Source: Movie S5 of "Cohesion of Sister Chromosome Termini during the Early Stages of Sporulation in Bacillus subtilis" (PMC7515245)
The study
The authors use live time-lapse imaging in a microfluidic chamber to follow the terminus region of the chromosome in Bacillus subtilis during sporulation, when a cell divides asymmetrically into a small prespore and a large mother cell.

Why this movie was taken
Strain CRW509 (tetOR-mCh WALP23-gfp ori-tetR-gfp) carries about 240 tetO sites near the terminus (171°). Red is TetR-mCherry bound to this array. Green is both the membrane (WALP23-GFP) and a second TetR, fused to GFP and made from a prespore-specific promoter, which can bind the array only if it is in the prespore. The two green signals are told apart by shape and position. Single overlay panel centred on one representative cell; neighbouring cells may be visible. Imaging every 3 min at 32°C, starting 3 h after resuspension in sporulation medium; the legend says 3-8 h, but 70 frames at 3 min would cover about 3.5 h. The legend gives a 1 µm scale bar.

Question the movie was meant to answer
Where are the labelled termini over time, and is a terminus signal detected in the prespore, and if so when?

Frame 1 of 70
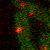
A starved *Bacillus subtilis* cell preparing to sporulate holds two chromosome copies stretched from pole to pole. From other work, the origins are tethered near the poles, and the asymmetric septum closes over one chromosome, trapping only its origin-proximal third in the prespore. The DNA translocase SpoIIIE, at the septum, then pumps in the rest, with the terminus arriving last. The mother cell keeps the other copy and later engulfs the prespore.

Here TetR-mCherry marks the tetO array near the terminus. The prespore-made TetR-GFP tests compartment: it can form a focus only if an array is inside the prespore and enough protein has been made there, so its appearance may lag behind DNA entry.

In this frame the termini are already labelled. One strong TetR-mCherry focus lies near the middle of the field, within or at the edge of the central cell, with weaker ones further along and in probable neighbours. The WALP23-GFP membrane signal is dim and diffuse, showing no convincing polar septum, and no compact TetR-GFP focus stands out. The cell is probably at or before polar division, but coarse resolution and compression could hide a septum. Whether the strong focus is one terminus or two unseparated sisters cannot be told.

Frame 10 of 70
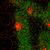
The central cell probably contains two labelled termini lying close together near midcell, which sharpens the earlier uncertainty about its strong focus. Over these 27 minutes the TetR-mCherry signal resolves into two spots about 9 minutes in and again, more widely and in two frames running, at 18-21 minutes, then reads as one compact focus by the end. Two sister arrays that repeatedly approach and part would look like this. In other work, sporulating cells hold their origins at the poles and leave both termini near the middle, where they jiggle with the surrounding DNA. One array stretched or fragmented by the coarse, compressed image is less likely with the spots resolved in consecutive frames, but overlap in depth could hide the second spot at other times.

The focus ends somewhat further along the cell, but a neighbouring cell's focus shifts similarly, so cell movement may explain this rather than DNA transport. WALP23-GFP still outlines no convincing polar septum and no compact TetR-GFP focus appears, so nothing yet shows a terminus in a prespore.

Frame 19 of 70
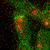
The central cell has now probably divided asymmetrically. About 42 minutes in, WALP23-GFP draws a straight bright band across the cell beside the labelled termini, and it persists through 54 minutes, as expected where a new septum stacks two membranes. The termini lie on one side of it, so that side is probably the mother cell and the other the prespore, though the far pole is hard to make out.

With the septum closed, SpoIIIE should be pumping one chromosome into the prespore, drawing its terminus in last. The TetR-mCherry signal fits this: it stays a single patch away from the septum until about 48 minutes, then at 51 and 54 minutes stretches along the cell into two parts, the leading one almost touching the septum by 54 and the other farther back. Probably one sister is being reeled in ahead of the other, although termini also jiggle and two frames cannot prove a pull. No compact TetR-GFP focus is distinguishable from the septal membrane, so entry is not yet shown.

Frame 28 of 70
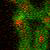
A terminus probably reaches the septum now, as expected for the last DNA that SpoIIIE pulls through. The elongated TetR-mCherry signal of 54 minutes shortens as it advances; it touches the WALP23-GFP band at 63 minutes, sits right on it at 66 and 69, stretches back into the mother cell at 72, and overlaps the band again at 75. By 78 minutes a single focus lies just behind the septum, and it stays there to 81. The focus is also weaker from 66 minutes, by roughly a third, which would fit loss of label from one of two arrays.

SpoIIIE strips proteins from the DNA it moves and transports the rest of a chromosome in about 20 minutes [PMC4744071], so an imported array would lose its TetR-mCherry at the septum, and the remaining focus would be the mother cell's own terminus. In this study's companion recording of a strain that makes TetR-mCherry in the prespore, two termini likewise advance, one overlaps the septum for about nine minutes, and one focus is left behind. Two termini merging behind the septum remains possible here, because entry itself is not seen.

No distinct TetR-GFP focus appears about 39 minutes after the septum was first seen, which slow reporter production could explain. The focus beyond the septum predates division and wanders, so it is probably in another cell.

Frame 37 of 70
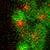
The prespore is becoming a rounded compartment as membranes probably begin to curve around it, possibly with its own TetR-GFP accumulating inside. Until about 90 minutes the green signal is mainly a band at the septum; from 99 minutes it widens away from the terminus, and by 108 minutes it fills much of the small compartment. Free TetR-GFP could look like this, since its gene sits close to the origin (-7°), in the DNA trapped first. However, in the companion recording of a strain with no TetR-GFP, WALP23-GFP alone goes from band to filled compartment in the same way, so this change does not show that the reporter is present.

The TetR-mCherry focus remains just behind the septum, in the presumed mother cell. It broadens against the septal edge at 96 minutes but is separate again by 99. This fits the mother cell's own terminus left behind after the overlap at 66-75 minutes. No TetR-GFP focus is distinct, but that does not mean a terminus is still excluded, because too little reporter or bright surrounding membrane could hide one.

Another bright green patch appears by 93 minutes and persists, at this cell's opposite end or in a neighbour; it may be another prespore.

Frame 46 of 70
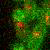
The prespore remains a bright, rounded compartment, while the strong terminus focus stays outside it, about 93 minutes after the septum was first seen. The bright signal keeps filling the compartment and looks more dome-shaped by 132-135 minutes. This would fit engulfing membranes, accumulating TetR-GFP, or both.

The TetR-mCherry focus meets the prespore edge at 126-129 minutes, where the two signals mix, but is separate again by 132, so this is contact or blur rather than lasting entry. With one array probably already imported and stripped of its label, this focus is best read as the mother cell's own terminus; the prespore copy would reappear as a TetR-GFP focus. Bright points inside the prespore do flicker, but none persists.

In the other possible prespore, a TetR-mCherry focus coincides with the green signal from 114 to 123 minutes and is gone by 126. That could be a terminus passing into a prespore and losing its label, but the patch is cut off by the field edge. No focus travels to it from the central cell, whose own focus stays in place throughout, so this terminus probably belongs to an adjoining cell.

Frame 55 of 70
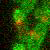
A bright patch now holds its place deep in the prespore, two hours after the septum was first seen, and it is the best candidate so far for TetR-GFP bound to an imported terminus. The prespore looks brighter toward its far end from 144 minutes; from 147 the brightest point stays at almost the same spot in every frame, and by 162 minutes it is compact. Before this the brightest point wandered from frame to frame. Engulfing membranes gathering at that pole could look similar, and in companion strains without TetR-GFP the prespore membrane can be as uneven as this, so the contrast alone does not decide.

The TetR-mCherry-marked terminus still lies on the mother-cell side, now pressed more closely against the prespore. A narrow gap at 135 minutes has closed by 138, and from 150 minutes the focus mostly abuts the prespore. At 162 minutes its front edge mixes with the green signal, but similar contacts at 96 and 126-129 minutes did not last. The growing prespore and its engulfing membranes may simply be meeting a terminus left in the mother cell.

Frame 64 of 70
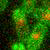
The sporulating cell keeps the arrangement it had at 162 minutes, now nearly two and a half hours after the septum was first seen: a labelled terminus remains in the mother cell, against the prespore. The TetR-mCherry focus mixes with the prespore's edge at 168 and 174 minutes but lies behind it at 171 and 180, then broadens back into the mother cell by 186-189. A terminus jiggling in the mother cell's own chromosome explains this better than stalled entry.

The compact patch toward the prespore's far end now has more support: it holds nearly the same position in every frame through 189 minutes and becomes sharper against the rest of the compartment at the end. In companion strains that lack TetR-GFP, the brightest point of the filled prespore keeps shifting around and the compartment becomes more even instead. A TetR-GFP-bound terminus therefore explains the patch better, though WALP23-GFP gathered in engulfing membranes at one place remains possible.

The other possible prespore shows two bright points side by side at 189 minutes. Membrane seen at its two edges could produce them, as could TetR-GFP foci or two adjoining cells; one frame cannot decide.

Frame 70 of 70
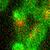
The sporulating cell ends the movie with one labelled terminus probably in each compartment, though only the mother-cell copy is secure. The prespore's bright patch lies away from the septum in every frame to 207 minutes. It shifts toward the side of the compartment at 195 minutes, then stays put and is more compact and stands out more than before. In companion strains without TetR-GFP, membrane signal alone leaves the prespore about evenly bright at this stage, so a mobile, TetR-GFP-bound terminus is the better reading. A local gathering of WALP23-GFP cannot be fully excluded. If the patch is a terminus, entry probably came well before detection, perhaps at 66-75 minutes, because detection waits on reporter build-up. The TetR-mCherry focus mixes with the prespore edge at 201 minutes but is clearly behind it at 207, so the mother cell keeps its own copy.

In the neighbouring cell, the compact terminus focus parts into two weaker spots from 198 minutes. The same focus resolved into two at 147-150 and 162 minutes and came back together, so these are probably two sister termini that repeatedly part and meet, now apart for longer. No clear septum shows whether they occupy separate compartments.

The paired points at 189 minutes in the other possible prespore merge by 192, so they were not stable foci.

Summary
A starved *B. subtilis* cell divides near one pole, trapping part of one chromosome in the prespore. In other work, SpoIIIE then pumps in the rest, terminus last and in about 20 minutes, stripping bound proteins as it goes [PMC4744071], while the mother cell keeps the second copy. At the start, the TetR-mCherry-marked termini lay near midcell, probably as two sister copies that briefly resolved at about 9 and 18-21 minutes. WALP23-GFP first showed a septum at 42 minutes, with the visible termini on the mother-cell side. The signal stretched toward the septum at 51-54 minutes, a focus lay on the septum at 66-69 and again at 75, and from 78 minutes one weaker focus remained just behind it. This is the likeliest time of terminus import. From 99 to 108 minutes the prespore filled with green signal, which membrane alone can produce. A brighter patch away from the septum held its position from about 147 minutes, was compact by 162 and stood out most from 189 to 207. It is probably TetR-GFP on the imported terminus. One TetR-mCherry focus remained in the mother cell to the end.

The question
The movie answers partly. Labelled termini are near midcell before division (frames 1 and 10). After the septum appears, they approach it (frame 19) and a focus overlaps it at 66-75 minutes (frames 23-26); afterwards one stays in the mother cell, close to the prespore (frames 28 to 70), which is the secure result. A prespore terminus signal is probable: the candidate TetR-GFP patch is steady from about 147 minutes, roughly 105 minutes after the septum was first seen, compact at frame 55 (162 minutes) and strongest at frames 64-70. Prespores in the study's companion strains without TetR-GFP show no such fixed, compact patch late on, although WALP23-GFP gathered locally cannot be fully excluded. The patch dates detection, not entry, because the reporter must first accumulate. No TetR-mCherry focus was seen to emerge on the prespore side.

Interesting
1. The mother-cell terminus stays beside the prespore for over two hours. The companion wild-type recording and the one with prespore-made TetR-mCherry show the same, so it is not a quirk of this cell. It could be tethered there, or the mother-cell chromosome could simply be arranged that way. The proximity is fairly sure, tethering a guess. Terminus-to-septum distance could be compared with other labelled loci, and in SpoIIIE and engulfment mutants.

2. A second bright compartment appears by 93 minutes, at the opposite end or in a neighbour. Two prespores in one cell would be a disporic cell. A TetR-mCherry focus lies in it at 114-123 minutes and then vanishes, yet none travels there from the central cell, whose own focus persists; this favours a neighbour. Confidence is low to moderate because the field edge cuts it off. Phase contrast and a separate membrane dye would settle the cell boundaries.

3. A neighbour's terminus focus resolves into two at 147-150, 162 and 198-204 minutes. Sister termini may part and meet repeatedly in a starved cell that shows no clear septum, much as the central cell's did before division. Confidence is low to moderate, since two cells could overlap. Imaging longer, with an origin label and a division-protein marker, would test whether the last separation comes before a delayed division.

